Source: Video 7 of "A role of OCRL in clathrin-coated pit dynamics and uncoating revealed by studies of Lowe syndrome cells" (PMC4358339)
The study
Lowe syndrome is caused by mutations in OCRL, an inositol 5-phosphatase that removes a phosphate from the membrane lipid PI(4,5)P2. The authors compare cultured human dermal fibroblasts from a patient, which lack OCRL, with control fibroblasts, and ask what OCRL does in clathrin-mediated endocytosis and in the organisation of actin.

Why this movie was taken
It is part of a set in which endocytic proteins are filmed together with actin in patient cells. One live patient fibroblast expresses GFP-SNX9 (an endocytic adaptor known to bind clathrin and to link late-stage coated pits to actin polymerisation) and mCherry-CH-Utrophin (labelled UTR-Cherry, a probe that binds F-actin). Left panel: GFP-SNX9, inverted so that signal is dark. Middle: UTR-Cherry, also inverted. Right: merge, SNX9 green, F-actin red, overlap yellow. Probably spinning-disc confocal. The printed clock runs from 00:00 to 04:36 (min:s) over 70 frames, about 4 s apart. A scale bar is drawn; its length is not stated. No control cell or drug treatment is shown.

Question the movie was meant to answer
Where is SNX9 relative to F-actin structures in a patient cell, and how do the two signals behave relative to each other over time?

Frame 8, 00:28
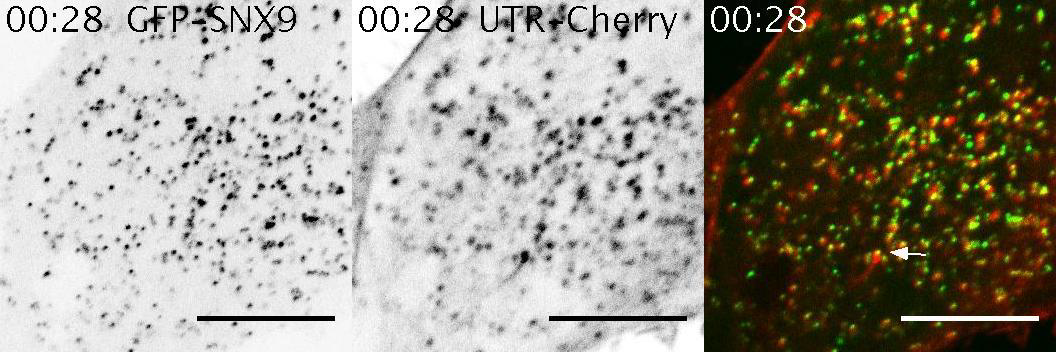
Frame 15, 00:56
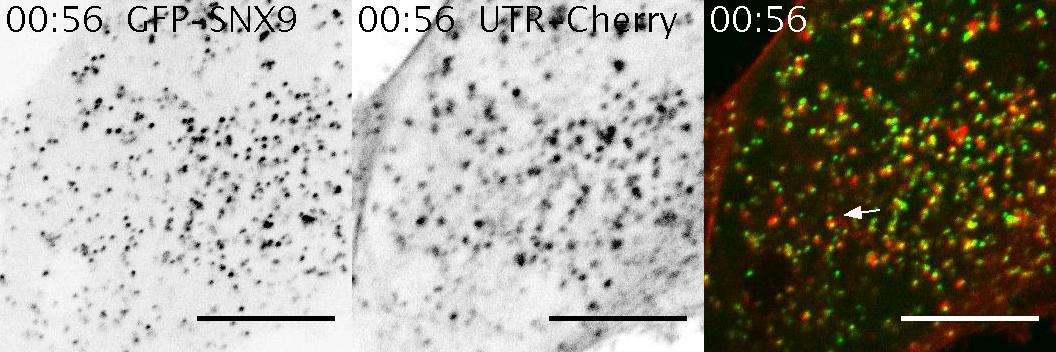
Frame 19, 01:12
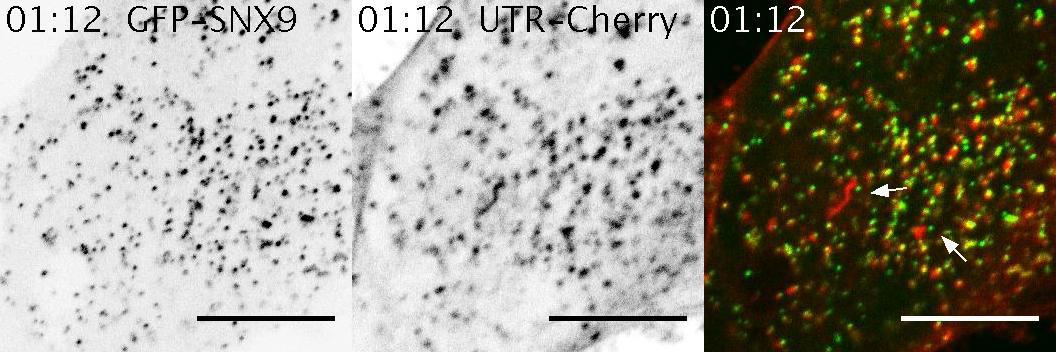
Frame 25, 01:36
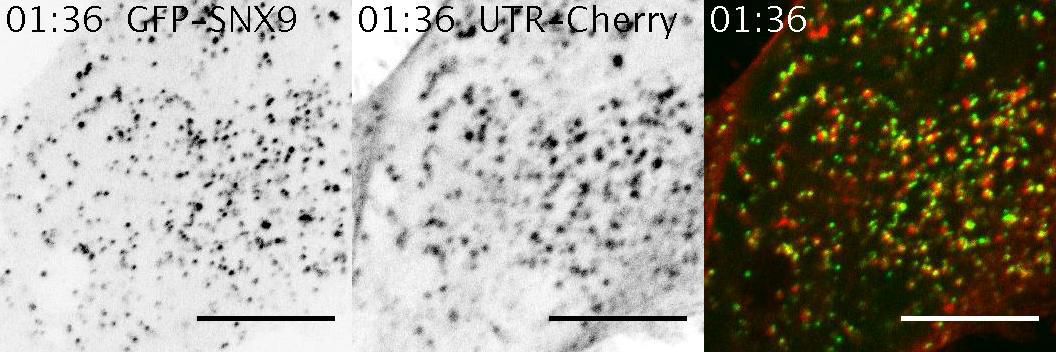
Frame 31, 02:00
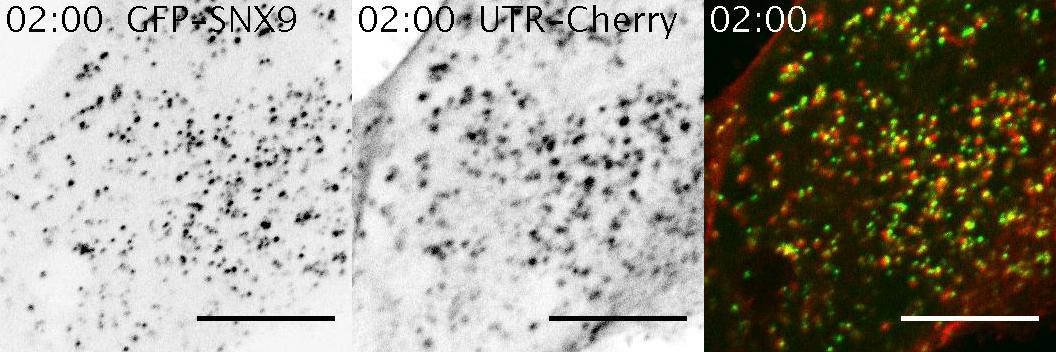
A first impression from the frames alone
Launch sites keep actin or SNX9 and can fire again, once in opposite directions. Seen: the patch where the first comet stalls gives rise to a second push by 00:36-00:44. At 01:24 the straight streak is thin in the middle with actin at both ends. Near the left margin, one comet goes inward and a second SNX9 spot leaves the same focus toward the margin. Inferred: some sites are clusters or platforms that release several SNX9-bearing structures, or a single membrane that divides, not one pit producing one vesicle. The notes describe these events separately and do not treat refiring as a property of the site.

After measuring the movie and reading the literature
Apparent refiring: mostly one vesicle that paused
In one cell from a Lowe syndrome patient, three spots seemed to launch actin comets repeatedly, but one looks like a single vesicle pausing, one like a moving vesicle beside a still neighbour, and only one sent out two comets, 16 seconds apart.

The decisive tests, a plaque marker and faster or sharper imaging, are not available here. Launches in this one cell also do not cluster beyond SNX9 density when time is ignored (P=0.08-0.24). That is against a general refiring property, though ten launches give little power.

Fibroblasts lacking OCRL keep coated vesicles that ride on actin comets. The reader proposed that some launch sites fire again. Of three named sites, one clearly sends out two comets.

At the lower-left patch the first comet arrives; it is not launched there. Its SNX9 head slows from 12.8 to 1.4 px per frame, then leaves at 13.4. No bright SNX9 stays at the stall point, although the actin does. One vesicle that pauses for about 12 s is the simplest account. A dim resident spot fades over the same interval, so merging or exchange stays open. A search of the field for this pattern found it once, and not in reversed time. I therefore do not claim stop-and-go as a general behaviour.

The straight comet is dim in the middle, with SNX9 at both ends, but only the right spot travels. The left lies near a weak resident seen before launch, though it brightens as the other leaves. Neighbours this close are common: half of all SNX9 spots have one within 8 px.

At the left margin one head leaves toward the lower right (frames 53-55) and another to the left (frames 57-59), with fresh actin behind it. This is unlikely for random SNX9 positions (P about 0.007-0.017), but the test was chosen after the event was seen. The second spot may be a neighbour, another product of one platform, or a fragment returning from the first head. What is seen is two departures; the cause is untested. A fourth spot persists as another leaves and does not refire.

Closely inspected regions of Videos 5 and 6 gave no second example. In Video 6 a head slows and circles before moving on, which is not a clean restart.

The source paper shows comets re-forming at the same places after drug-induced actin loss, with related recovery in other figures, and not spontaneous refiring. In other cells one coated structure can host several scissions. What remains new is one pair of comets from one focus, ordinary in kind.

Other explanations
1. One platform or clathrin plaque releases several vesicles (0.2 for C; also open for D). For: C's two departures; D's bright spot persists; the paper reports clustered pits in patient cells. Against: no plaque marker, one pair, no refiring at D.
2. One membrane divides (0.1 to 0.15 for C). For: head (56,179) f55 is followed by a weak spot (54,172) f56, then two at f57; (54,172), (41,168), (30,171), (20,176) are near-constant steps of about 11-14 px, so the second spot may have turned back from the first head rather than started at the focus. Against: little new actin in mid-tail, 98 to 107.
3. Exchange or merging at A (0.25): the arriving vesicle stops and the resident leaves, or both leave together. For: the resident dims. Against exchange: no bright spot stays behind.
4. Imaging artefact (below 0.05): no repeated frames, neighbours stay fixed.

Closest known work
PMC4358339 (source, opened in passages and figures): nearest. Same cells; comets re-form at the same sites because vesicles keep nucleating ability. Differs: after drug-induced actin loss, not spontaneous. PMC3062526 (opened, passages): scission events cluster at hot spots, about half leave the coated structure in place, and one structure can host several. Differs: NIH-3T3 cells, direct scission assay, no comets. What is left as new: one spontaneous pair of comets leaving one focus in different directions. PMC5674896 (opened, passages): SNX9-driven comets in OCRL deficiency; no refiring in the passages read. PMC2921345 (opened, passages): vesicles released from tubules move on comets; no refiring in the passages read. PMC2731173 and PMC5511353: abstracts only, clathrin plaques.

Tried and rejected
My first reading that Video 6 repeats the stall-and-restart was dropped: its tracked head slows to about 1 px per frame and circles (f17-f26), then moves at 2-6 px (f27-f41), a slower change than at A. Shuffled-frame test failed for the launch detector, so its counts are not a comet census. SNX9 persistence is no sign of a special site: median SNX9 position occupied 89% of frames, A 59%, B 97%, C 29%. SNX9 balance at A did not decide between pass-through and exchange. Launches do not cluster when time is ignored. A link from A's vesicle to the comet at f15 is possible but the head is lost after f11. Six literature searches gave no direct match. Tests not possible here: a clathrin plaque marker, faster imaging, super-resolution or correlative EM at the sites.

